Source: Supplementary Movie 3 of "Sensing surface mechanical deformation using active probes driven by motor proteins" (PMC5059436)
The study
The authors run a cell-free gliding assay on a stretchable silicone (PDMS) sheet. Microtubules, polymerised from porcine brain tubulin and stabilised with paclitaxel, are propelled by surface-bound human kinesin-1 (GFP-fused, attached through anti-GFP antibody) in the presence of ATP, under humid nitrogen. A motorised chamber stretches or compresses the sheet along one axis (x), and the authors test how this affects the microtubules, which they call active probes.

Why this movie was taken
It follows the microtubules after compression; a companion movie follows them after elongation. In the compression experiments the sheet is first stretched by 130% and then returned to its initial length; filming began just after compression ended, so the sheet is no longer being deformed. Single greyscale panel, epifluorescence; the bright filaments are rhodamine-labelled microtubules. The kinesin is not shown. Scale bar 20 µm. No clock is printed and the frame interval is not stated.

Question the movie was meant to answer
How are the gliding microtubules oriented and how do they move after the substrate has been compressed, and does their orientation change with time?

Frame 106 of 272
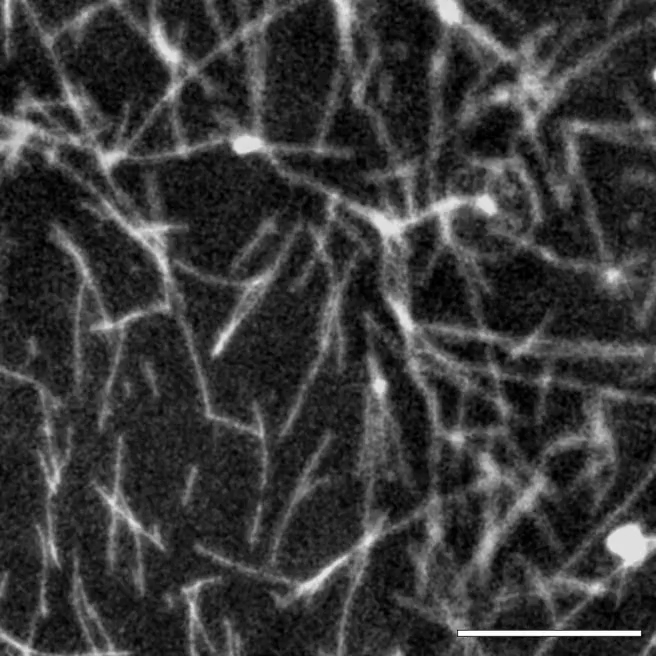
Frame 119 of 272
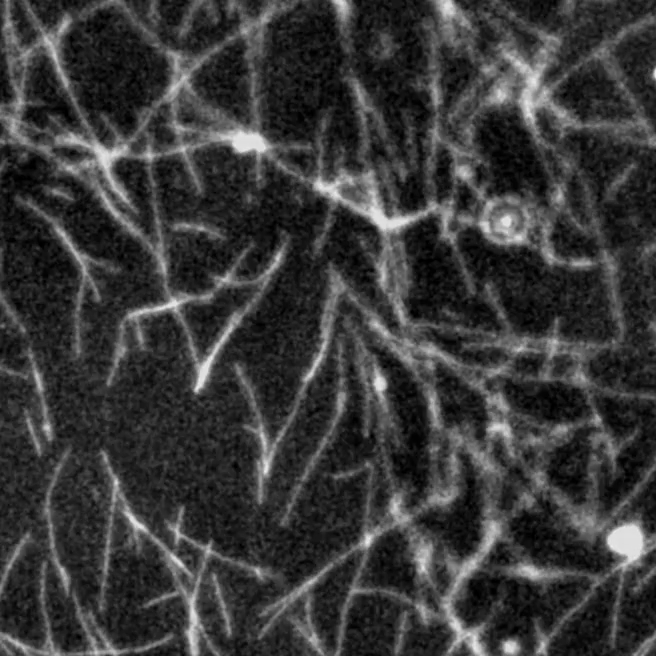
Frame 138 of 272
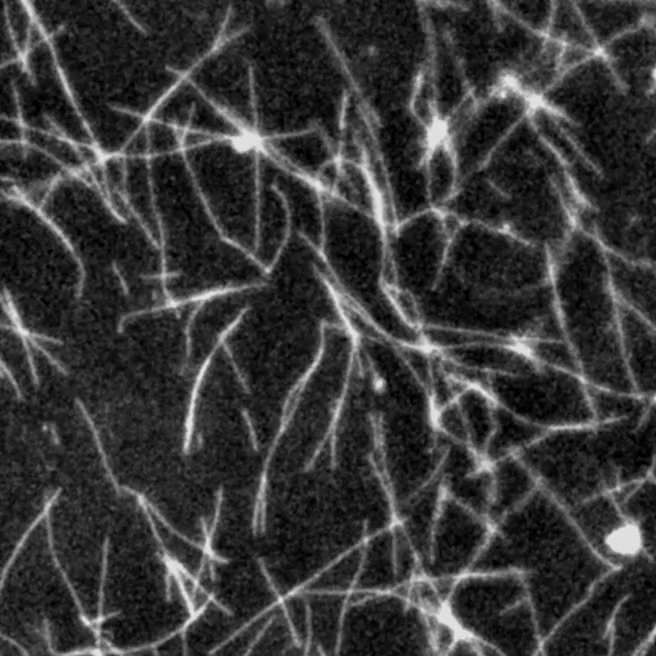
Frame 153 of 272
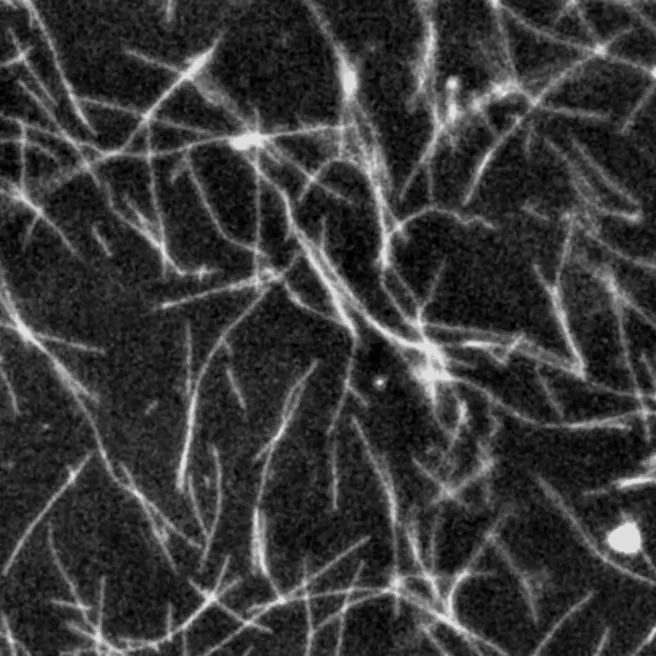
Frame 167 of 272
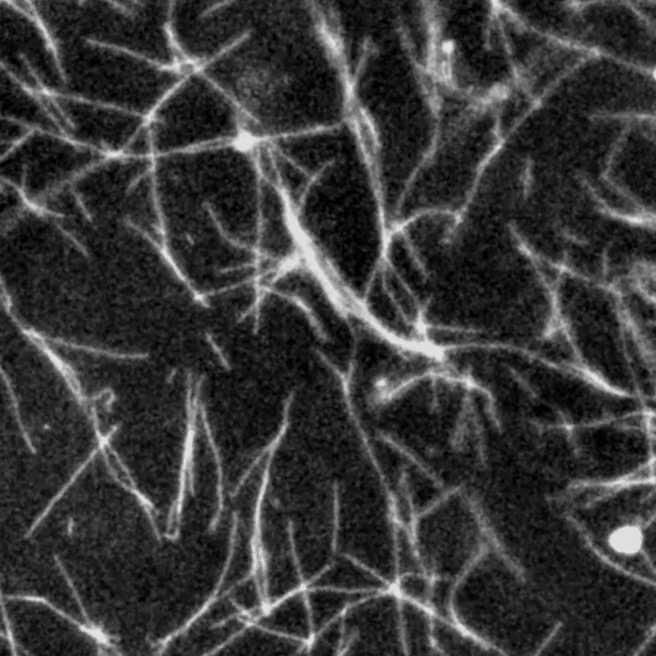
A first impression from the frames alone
The preferred axis rotates one way, about 40° counterclockwise, in a sheet at rest. Random steering should weaken alignment without choosing a direction. The measurements already made for this movie give an unchanged axis to about frame 106, about 20° of tilt by 138 and about 40° by 268, always counterclockwise, with alignment partly recovering after 186. The contact sheets agree: mostly steep at the start, many filaments on one oblique slant at the end. A handed bias in gliding is one candidate; directional turning has been described in dense kinesin-microtubule layers, from my general knowledge. Invasion by filaments from outside, local crowding or residual flow could also do it. One field cannot separate these.

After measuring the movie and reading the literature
Microtubules' shared direction slowly turns after compression
In one movie of one field, microtubules gliding on a released silicone sheet keep part of their alignment while their shared direction swings about 40 degrees counterclockwise, and somewhat more tracked filaments curve left than right; two other movies of the paper do not show the left curving.

This is one field in one movie, and the handed turning I found in it does not appear in the two other movies where it could be tested: 48 of 97 path groups in Movie 2 and 71 of 143 in Movie 1 turn left. Movie 1 is a weak test, since simulated turning is under-read by about half at its scale. No second field after compression exists here.

What is seen is firm. After compression the microtubules lie roughly upright, as the paper says. Their shared axis then moves from 87° to 132°, with order 0.38 at first and 0.28 at the end. Tip headings give the same swing, 86° to 127°. All 4 quadrants end counterclockwise, but with different timing, with backward steps, and by only 23° in the upper right. Stationary bodies do not rotate, so neither camera nor sheet is turning. The claimed recovery of alignment late in the movie is within scatter.

The filaments themselves turn. Difference images show each new leading tip and vacated tail. After merging tracks that share a path, 165 of 266 groups turn left, on average 0.49°/µm [0.19, 0.76]. Mirrored images reverse the sign, and simulated filaments return the curvature put in. Over about 84 µm of gliding this suffices for the swing (inference). The timing fits less well: the first third turns less than predicted, the last third is unresolved, and stricter detection leaves too few tracks to show the effect.

The cause is untested. Turning has the same sign for filaments moving up, down, left and right, which excludes a uniform flow, and is similar at low and high local density. Those points favour a handed bias in gliding. Its absence elsewhere, its dependence on starting angle and the uneven timing favour local steering between filaments. I rate local steering slightly more likely.

Handedness also needs care. The paper draws the filaments hanging from the sheet with the objective below, so left here would be right from the motor side, if the image is not flipped.

The paper does not report the swing in what I read. Its order parameter is a magnitude and cannot register it, and its angle histograms are single moments. The kind is known: the nearest paper I opened, PMC12867714, describes chiral gliding of actin and cites counterclockwise kinesin-microtubule rings by Kim et al. 2018, which I could not open. What remains new is a slow swing of a compression-imposed alignment, in one field. The deciding test is signed tip curvature in many fields, with and without compression.

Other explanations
1. Local collisions and bundle steering, about 45%. For: quadrants turn at different times; turning depends on starting angle; no repeat in 2 movies. Against: similar at all local densities and headings.
2. Intrinsic handed gliding, about 30%. For and against as above. Also, Fig 1a draws the filaments hanging below the sheet and the objective beneath, so the view is from the filament side; left here would be right from the motor side, unless the camera flips the image. Supertwist sign can therefore not be matched to other work.
3. Chance from few independent filaments in one field, about 10%. Against: block bootstrap 0.38 to 0.77, path-group sign test p=0.0001; groups may still be correlated.
4. Invasion from outside, about 10% as main cause. Gliding about 84 µm exceeds the field of about 72 µm, so residents are replaced (inference); tracked filaments nevertheless turn inside the field. Residents and newcomers were not followed separately.
5. Uniform flow, below 5%: opposite travellers would bend with opposite signs, and do not.
6. Camera or sheet rotation, below 2%. 7. Tracker bias, below 3%.

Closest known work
Nearest opened: PMC12867714, chiral curved gliding of actin on a plant myosin. Same: gliding filaments with a consistent sense of curvature and a collective outcome. Different: actin and myosin, clockwise seen from the motor side, strong bias, ring formation. Its discussion cites Kim et al. 2018 (Soft Matter, 'Large-scale chirality in an active layer of microtubules and kinesin motor proteins') for counterclockwise kinesin-microtubule rings with a crowding agent, attributed to left-handed supertwist. Kim 2018 was not available here; from memory it also reports rotation of the global alignment axis, not verified.
Wada 2015: title only. PMC8866476: passages read, filaments curve under a side force; no handed bias in those passages. PMC9894751: passages read, loops of either sense set by defects. PMC4569553: abstract opening only, rotation about the long axis.
Left as new: a slow swing of an alignment imposed by substrate compression, with left-turning filaments, in one field. Not more than that.

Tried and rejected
First tip tracker kept 5 tracks, mean sign clockwise and meaningless. At 5 sd with wider search 18 tracks, -0.09; at 4 sd 83 tracks, 0.29, not significant. Settings of 2.2 to 3 sd give 0.45 to 0.80. Blob positions first measured in the wrong place, redone. The idea that the paper's S falls because it is tied to a fixed axis was dropped on seeing equation 1. Movie 1 failed in code, was redone, then checked with simulated filaments: the setting under-reads 0.58 as 0.28 and returns -0.11 [-0.22, 0.01] for 0; chance tracks 0 to 4 against 172. My earlier reading of Movie 1 as a clear null was too strong. One Movie 1 setting gave 5 tracks at 1.92 and was ignored as too few. Movie 2 trailing ends at one setting gave 0.58 [0.10, 1.04], others include zero. Path merging is imperfect: one group holds 68 tracks.

